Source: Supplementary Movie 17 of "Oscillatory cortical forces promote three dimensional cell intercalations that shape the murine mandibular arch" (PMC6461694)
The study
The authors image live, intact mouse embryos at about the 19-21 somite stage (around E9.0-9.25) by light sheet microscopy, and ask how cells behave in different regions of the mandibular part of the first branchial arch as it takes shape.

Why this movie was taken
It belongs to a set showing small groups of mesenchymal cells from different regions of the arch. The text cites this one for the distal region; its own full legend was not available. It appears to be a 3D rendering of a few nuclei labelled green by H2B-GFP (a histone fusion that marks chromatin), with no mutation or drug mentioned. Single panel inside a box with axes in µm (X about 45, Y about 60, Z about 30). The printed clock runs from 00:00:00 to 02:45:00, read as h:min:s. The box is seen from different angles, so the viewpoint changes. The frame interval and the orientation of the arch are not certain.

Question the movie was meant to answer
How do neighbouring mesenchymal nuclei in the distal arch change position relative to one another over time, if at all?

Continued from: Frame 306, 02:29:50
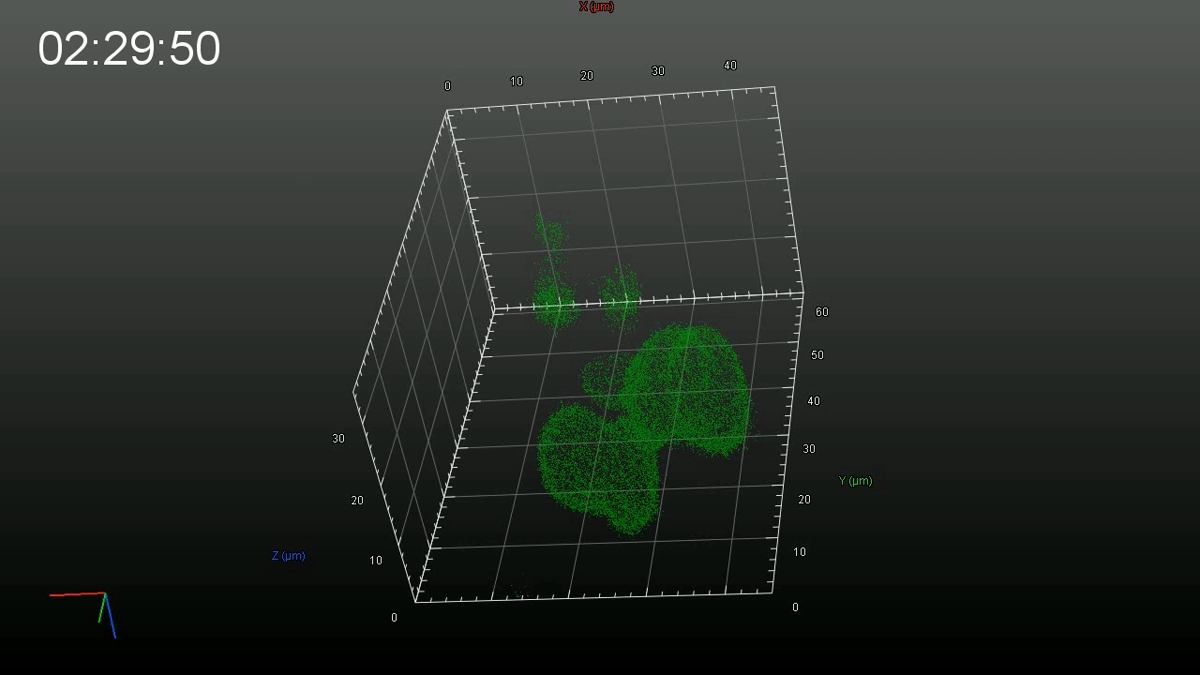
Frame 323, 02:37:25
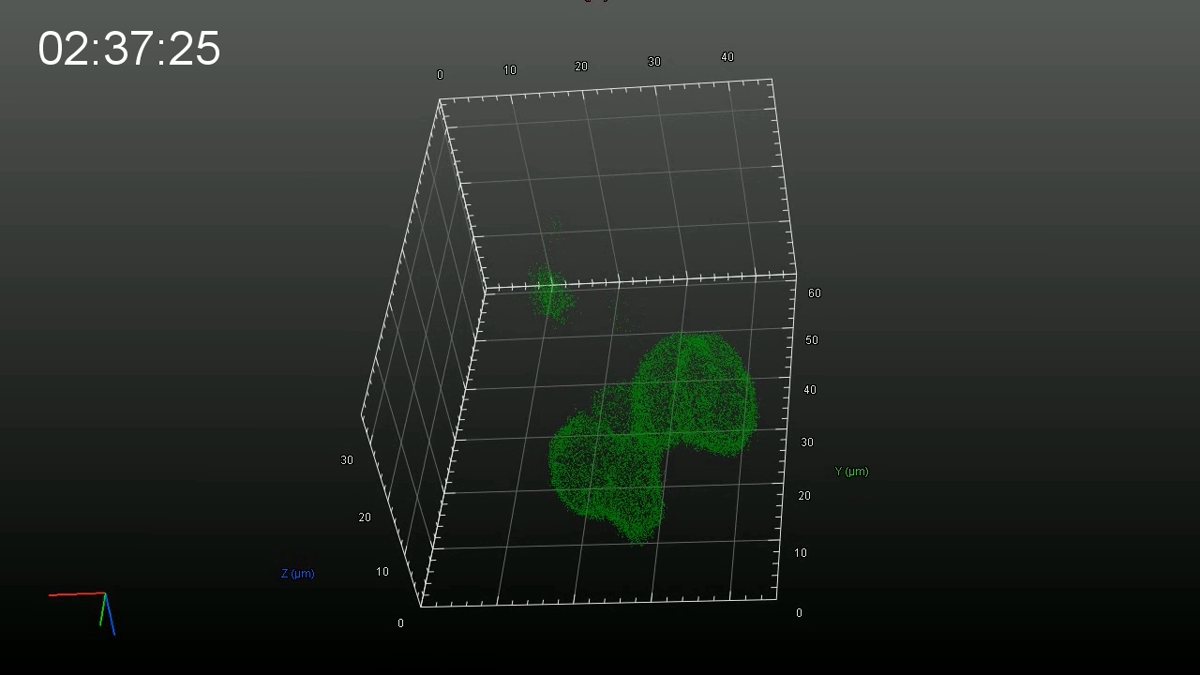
The distal mesenchymal cells keep their neighbours, and their shared drift is slow. While the view is fixed, the chain nuclei move by about a micrometre, in small steps near 02:32 and 02:36, and their order does not change. Cells held by matrix and contacts with neighbours could stay this still relative to one another, while embryo drift or growth carries the group slowly.

After 02:36 the view turns again. The small, sparse nucleus then appears to close its gap with the tapered half of the chain, but it does so only with the turn, so it lies at a different depth from the chain and the cells are not coming together. The far-end pair remains one broad outline with no returning notch, and no chain nucleus shows mitotic condensation.

Two separate fragments fade almost completely while the third weakens and then recovers. That divergence weakens my earlier suggestion of a shared signal change; each is more probably cut differently by a crop face.

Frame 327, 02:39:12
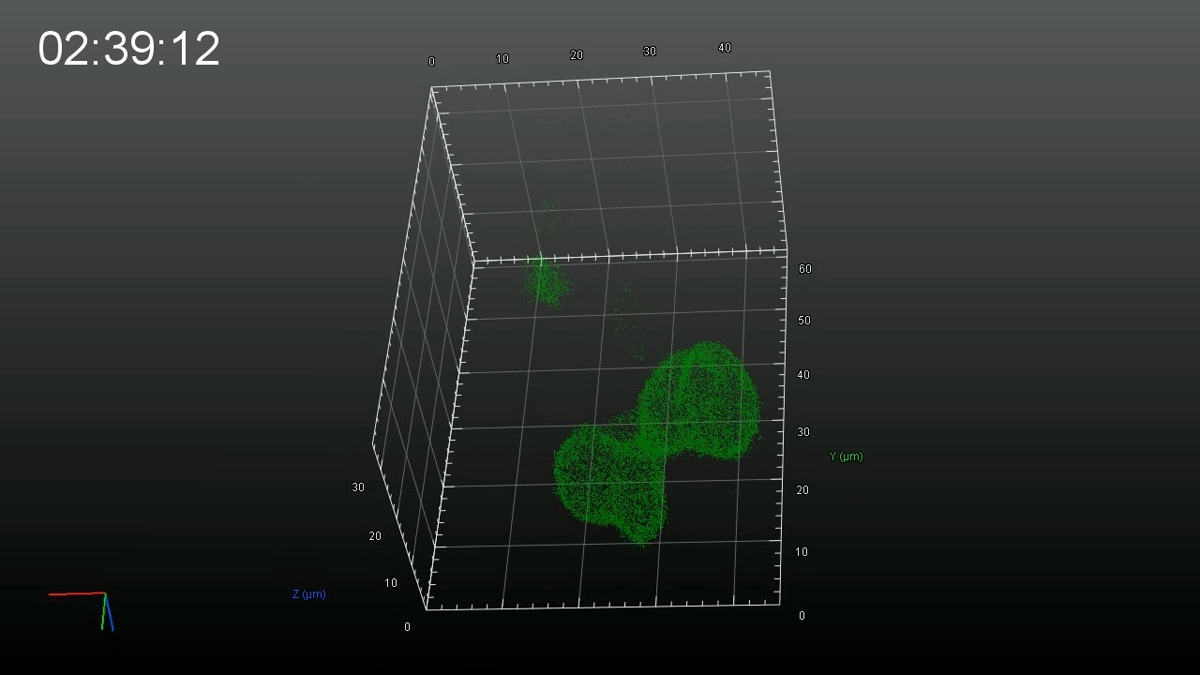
The distal mesenchymal cells show no detectable rearrangement over this interval of under two minutes. The view turns continuously, and the nuclei shift smoothly with the box instead of in a step, so this is probably a single recorded volume seen from a changing angle. It says little about motility.

The turn does clarify how the cells are stacked. The small, sparse nucleus sweeps across the junction between the two halves of the chain, faster than the chain itself, until only a sliver shows. A nucleus far behind the chain would swing the other way, so this one must lie on the near side, roughly 20 µm in front of its apparent neighbours and close to the crop's near face. It is therefore not in contact with them. Within the far-end mass, an inner rim sharpens and a shoulder appears on the outline. This fits two nuclei lying partly one behind the other, so the single outline seen before reflected overlap in projection, not fusion or a change in the cells.

No nucleus shows condensed or separating chromatin. The sparse specks between the chain and the remaining fragment are too faint to call a nucleus.

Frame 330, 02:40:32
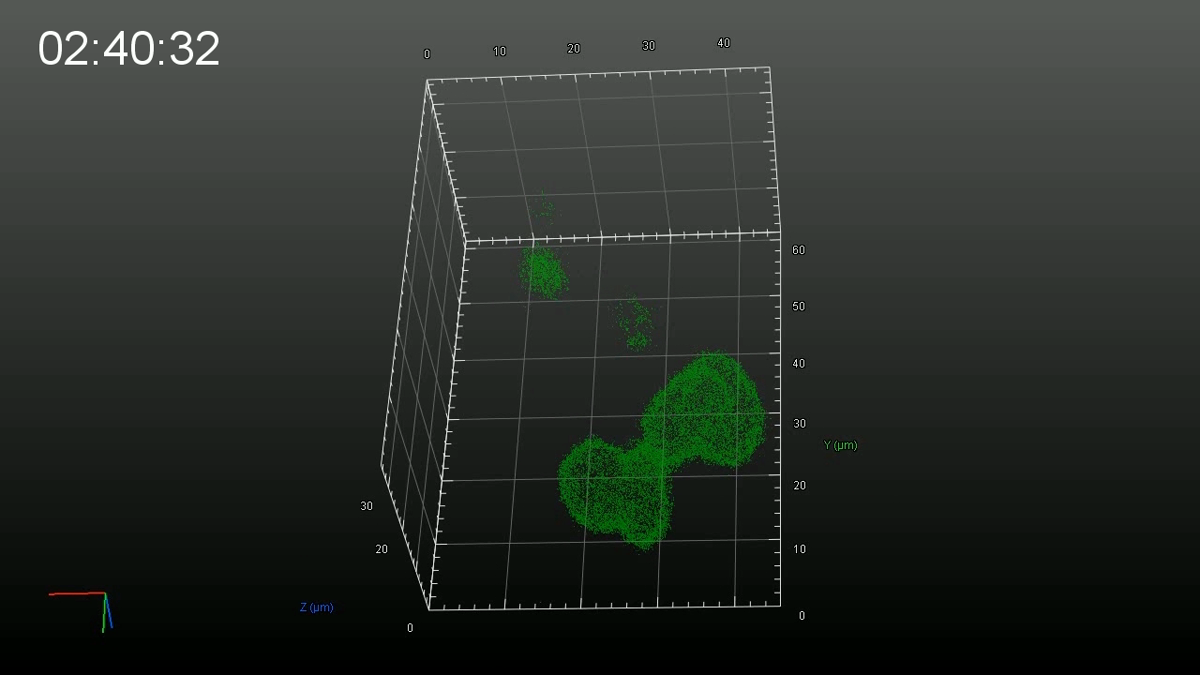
The distal mesenchymal cells keep their arrangement, with only a slight shared displacement late in the interval. For most of it the nuclei turn smoothly with the view, probably as one recorded volume. Between 02:40:05 and 02:40:32 both halves of the chain then step together by roughly a micrometre, more along Y than X, and chain order does not change. A small step shared by both halves fits residual tissue growth or embryo drift better than crawling.

At that same step, the far-end mass loses some of its steep inner rim and its inner shoulder flattens. Its two overlapping nuclei have probably turned or slid slightly, as they did reversibly before. No nucleus shows mitotic condensation.

The specks between the chain and the remaining fragment now strengthen into a patch, so my last note was too dismissive: they probably belong to a nucleus at a crop face. The remaining fragment also becomes denser, which suggests a small depth shift or a signal change between volumes, not new cells arriving.

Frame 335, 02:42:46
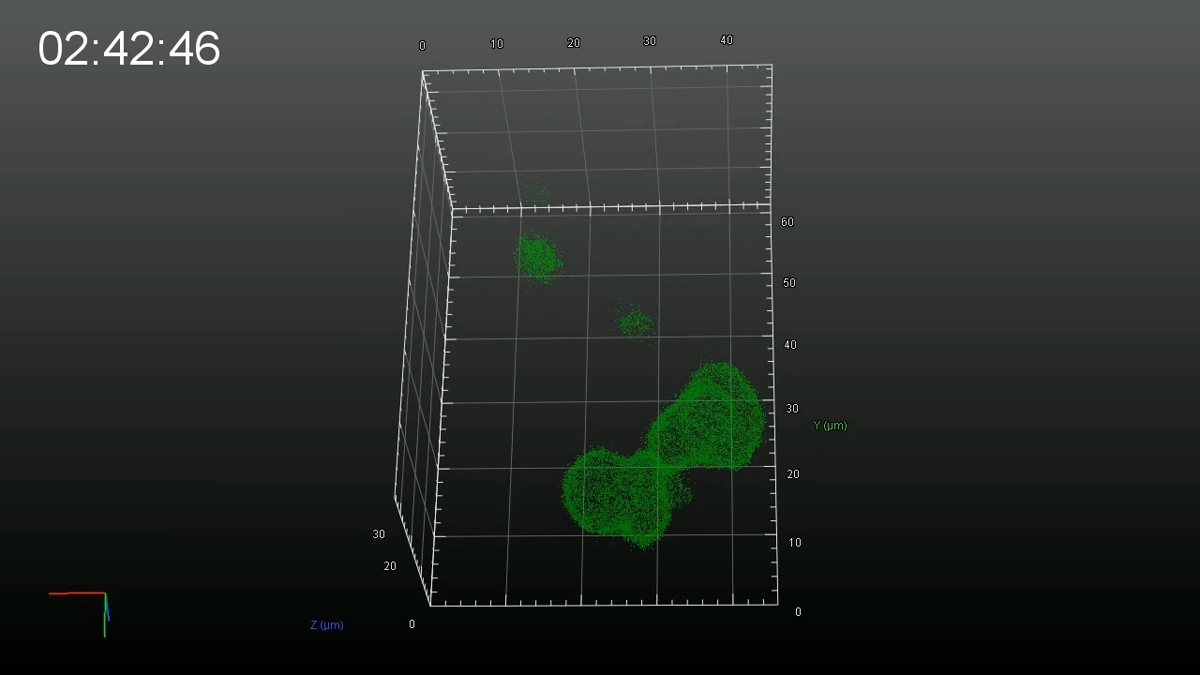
The distal mesenchymal cells show no detectable movement relative to one another over these two minutes. The view keeps turning toward face-on, and the nuclei shift smoothly with it, without the small jump that has marked a new volume, so this is probably one moment of tissue seen from changing angles.

The turn adds to the picture of how the cells are stacked. A sparse bump emerges beside the tapered half of the chain, on the side opposite where the small nucleus disappeared. Its path fits that same nucleus crossing in front of the chain in projection, because it lies some 20 µm nearer the viewer. This would look like a neighbour swap if the rotation were ignored. Within the far-end mass, the overlapping outlines remain visible as their offset changes gradually, again fitting two nuclei at different depths.

The patch between the chain and the remaining fragment becomes more compact, probably through foreshortening and not chromatin condensation. No nucleus shows a mitotic plate or separating chromatin.

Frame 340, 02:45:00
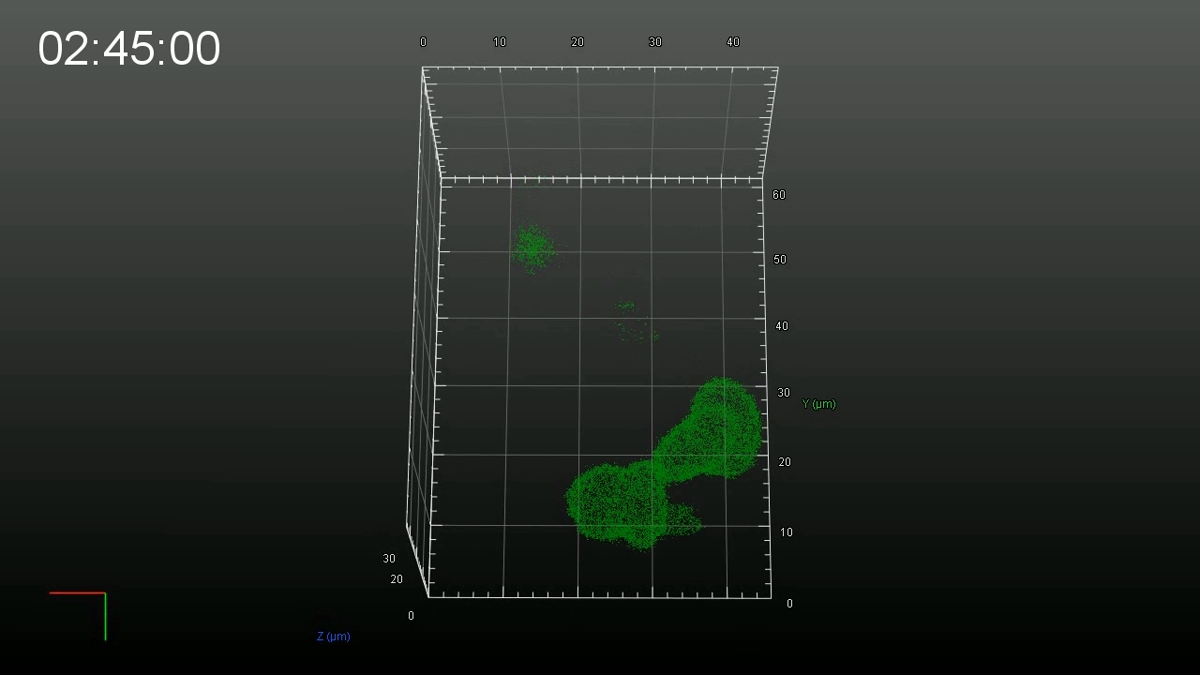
The distal mesenchymal cells finish the recording with their neighbour order intact. Until 02:44:33 the chain nuclei turn smoothly with the view, and the small nucleus on the near side emerges further from the tapered half, as expected from its depth offset. The patch between the chain and the remaining fragment stretches into two loose clusters as the view turns, so its earlier compactness was foreshortening.

A new volume probably arrives at 02:45:00, and both halves of the chain shift together by about a micrometre, so the slow drift has not stopped. The patch almost vanishes and the remaining fragment thins, probably through a slight depth shift at a crop face or a drop in signal, and not cell death. In the tapered half, a notch and inner rim reappear between two rounded nuclei, without condensed chromatin, again suggesting slight turning or sliding rather than division.

Over 2 h 45 min, the chain cells travel together and jostle without trading places. Such cohesion could let distal mesenchyme move as a unit, but arch growth remains inseparable from embryo drift, and one small cropped group cannot speak for the region.

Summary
Mandibular arch mesenchyme is loosely packed cells in matrix, which could shape the arch by dividing, growing or changing neighbours. H2B-GFP shows only nuclei. The group travels together in steps: about 2 µm per recorded volume until 00:52, then smaller steps, and about half a micrometre to one micrometre after 02:00, with small steps still at 02:40 and 02:45. Allowing for viewpoint, the net shift from 00:00:00 to 02:45:00 is roughly 12-15 µm in X and 32 µm in Y. The chain's two main masses stay about 19-21 µm apart. Outlines loosen and close reversibly (02:01-02:22), and no mitosis is evident. The lone nucleus is gone by about 01:38, carried out through the leading face of the crop. The four nuclei of the chain at the start can probably all be found at the end, in the same order. The small sparse nucleus seen beside them later is a different cell, some 20 µm nearer the viewer and cut by the crop.

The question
Mostly answered for this group: the neighbours move together with little relative change and no visible exchange. The line joining the two masses keeps nearly its length and turns by only about 5°. The largest relative shift I find is the tapered nucleus moving about 4 µm past its rounded partner, a fraction of a nuclear diameter. Independent crawling would have scattered them. This agrees with later work from the same laboratory, which describes a lack of cell rearrangements in the bulbous distal region, against oriented intercalation in the narrow middle region, and finds the distal region stiffer (PMC7327709). Several nuclei leave the box, no outside landmark is visible, and one small group cannot represent the distal region.

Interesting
1. Depth can imitate neighbour exchange. The small nucleus seems to change sides as the view turns, but one fixed position close to the near face explains its whole path. I am confident of this. The bump on the chain's high-Y side at the start is probably the tapered nucleus, which lies on the far side; tracking it in the uncropped volumes would confirm this.

2. Each mass probably contains two closely associated nuclei whose notches open and close without condensed chromatin. They could be recent sisters or adherent neighbours. I am fairly sure of the reversible outlines, but kinship is a guess. Earlier recordings or sparse clonal labelling, with a membrane marker, would test it.

3. By the printed clock the group first travels at about 25-30 µm per hour and later at about 8. Cell migration reported for this arch is below about 5 µm per hour (under 30 nm in 20 s, PMC7327709), so the early motion is probably mostly embryo drift or settling, with growth as a possible part. I am confident of the shared motion, not its cause. Registering to beads, arch epithelium and distant tissue would separate them.

